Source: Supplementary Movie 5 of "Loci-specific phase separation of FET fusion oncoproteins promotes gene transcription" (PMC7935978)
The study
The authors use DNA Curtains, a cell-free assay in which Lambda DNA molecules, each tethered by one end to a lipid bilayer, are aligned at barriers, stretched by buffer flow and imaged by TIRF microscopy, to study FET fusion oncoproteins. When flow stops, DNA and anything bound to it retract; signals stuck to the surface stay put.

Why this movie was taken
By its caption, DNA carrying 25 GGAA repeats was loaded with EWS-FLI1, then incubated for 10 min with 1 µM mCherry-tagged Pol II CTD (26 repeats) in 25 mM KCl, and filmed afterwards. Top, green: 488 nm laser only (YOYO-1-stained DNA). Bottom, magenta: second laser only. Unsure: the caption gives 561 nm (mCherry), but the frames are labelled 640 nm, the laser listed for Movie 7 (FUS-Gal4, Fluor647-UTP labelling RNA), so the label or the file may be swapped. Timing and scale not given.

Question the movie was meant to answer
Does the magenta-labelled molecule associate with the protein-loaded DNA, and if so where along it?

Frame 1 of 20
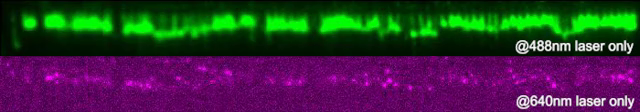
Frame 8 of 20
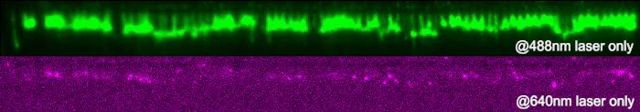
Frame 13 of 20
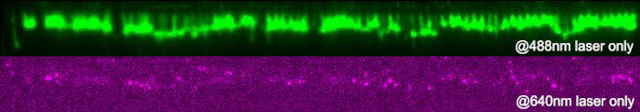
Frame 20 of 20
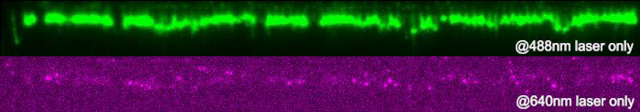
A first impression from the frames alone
Crowded DNA appears shorter than sparse DNA, and the difference persists after retraction. Seen: thick, bright YOYO-1 blocks tend to end closer to the presumed tethered edge. Several neighbouring stretches with little DNA extend farther, so the contour steps where DNA density changes. The steps remain in frame 20 after the DNA shortens. Inference: compaction may depend on how many loaded DNAs lie side by side, as expected if EWS-FLI1 condensates pool between neighbours. The main rival is hydrodynamic: DNA in a crowded bundle shields its neighbours and feels less drag. Shielding alone should fade as flow falls, but flow is not shown and may not be zero in frame 20. Display saturation also widens bright blocks.

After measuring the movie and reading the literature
Stepped DNA edge is real; crowding link unproven
In one row of protein-coated DNA strands the free ends form a stepped edge that survives partial relaxation in the single relaxed frame, but the movie cannot show that crowding causes it, because shorter DNA automatically looks brighter and more crowded.

Untested first: no raw unsaturated data, flow record, zero-flow view of this field or density-matched bare DNA is available, so cause cannot be decided. The evidence is one field and one shortened frame; the file holds only about four distinct images.

Seen: the free ends of EWS-FLI1-loaded DNA form a stepped contour. Four blocks end near row 29-30 and two thin runs near row 36-37 in frame 19; in frame 20 at 23-26 and 30-31. Order is preserved (rho 0.92) and long and short parts shrink by the same factor, 0.72-0.77.

The words 'crowded' and 'sparse' hold up less well. By hand-picked count, 8 of 11 regions follow the rule, but two lone blobs are short and one thick block is long. The thin runs carry only about 22% less integrated YOYO-1 or less, concentrated at the tip. Stretching a strand dims its barrier side, so long DNA looks sparse whatever its surroundings: simulated identical strands give -0.72 between barrier-side brightness and tip. That simulation matches only one of three observed statistics, so it removes the visual cue as evidence without excluding a modest density effect.

Across 52 strands, tip position is unrelated to own signal (-0.06) or spacing (0.04). It is related to neighbourhood signal in frame 19 (-0.34, p 0.02; centroid -0.50), which favours the reader, but not in frame 20 (-0.04). Persistence, the core of the claim, therefore holds for the steps and not for the density relation.

Three other movies were measured. EWS-FLI1 DNA in Movie 1 gives -0.18 under flow (not significant) and -0.37 while retracting (p 0.01), but bare DNA there gives -0.35 in one of two flow-on states. FUS-Gal4 movies give nothing significant under flow.

The paper supplies the ordinary background. It plots shortening of ~35-40% at 250-500 nM EWS-FLI1; this field is its Supplementary Fig. 6a at 2 uM and 25 mM KCl. The FLI1 DNA-binding-domain control shows Y-shaped bundles, so joining at this salt does not need the self-associating domain. Fusion between strands is reported for FUS-Gal4.

I infer uneven compaction in runs of neighbours, at about even odds; joined ends are not resolved. Shielding is not excluded. I found no paper plotting curtain length against strand density, but compaction and bridging are known, so interest is low.

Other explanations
1. Density-dependent compaction by condensates pooling between neighbours (the reader), ~0.17. For: f19 neighbourhood -0.34 (p 0.02), centroid -0.50 (52 strands); Movie 1 retracting -0.37 (85 strands); 8 of 11 hand-picked regions. Against: no relation in f20, none with spacing or occupancy, bare DNA -0.35 in one of two flow-on states, short lone blobs, a long thick block.
2. Bridging through the DNA-binding domain at 25 mM KCl, with slanted joined strands reaching less far, ~0.2. For: FLI1 DBD alone at the same dose and salt draws neighbours into Y-shaped bundles, some shorter than single strands by eye (Supp Fig 6c; not counted). Against: not resolvable here.
3. Hydrodynamic shielding as main cause, ~0.08. For: the bare-DNA relation in Movie 1 frame 9, which detection bias could also give. Against: lone blobs are not longer. Persistence in frame 20 does not exclude it: flow there is unknown, and flow-off frames of Movies 1 and 6 collapse to the barrier.
4. Saturation and blur, ~0.05: they widen blocks, but the brightest row itself shifts by about 10 px between blocks and thin runs (a check profiles), so they do not create the steps.

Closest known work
PMC7935978 (source, opened): nearest. Same field; reports dose-dependent EWS-FLI1 shortening, salt-dependent FUS-Gal4 shortening and fusion between strands; does not relate length to local strand density in what I read. PMC10195810 (opened, passages): the group's protocol; its Fig 2B caption matches this condition; says DNA with proteins will 'shrink back to the barrier and talk with nearby molecules' when flow stops. PMC7932698 (opened, passages): HP1alpha compacts curtain DNA from the free end, in cis; no neighbour effect in passages read. PMC13539107 (opened, passages): SMC bridging-induced condensation reinforced by local DNA density, and zippering of two DNAs; closest concept, different protein and readout. PMC12377632 (not opened, abstract only): tethered lambda DNA in flow with PEG. Left as new, if real: neighbour-dependent length in an EWS-FLI1 curtain, which this file cannot establish.

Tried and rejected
Barrier-side brightness vs tip (-0.44 to -0.74 across edge definitions): not evidence of density, since equal-density simulation gives -0.72. Fixed-threshold edges vs total: 0.07/0.02 in f1 but +0.41/+0.35 in f20, so sign depends on frame and threshold. Circular-shift tests used because neighbouring columns are correlated. My row-38 window truncates the longest tips and lowers their totals, biasing total vs tip negative; not rerun at strand level, though the 52-row version for x<500 gives -0.13 overall. Many correlations were run without multiple-test correction. Magenta per region: noisy; thin run 256-381 overlaps most blocks (256-493), second thin run is lower (222-254) and one block higher (603-740), so a protein difference is not excluded. Supplement panels were viewed, not measured. Movie 3 not opened.

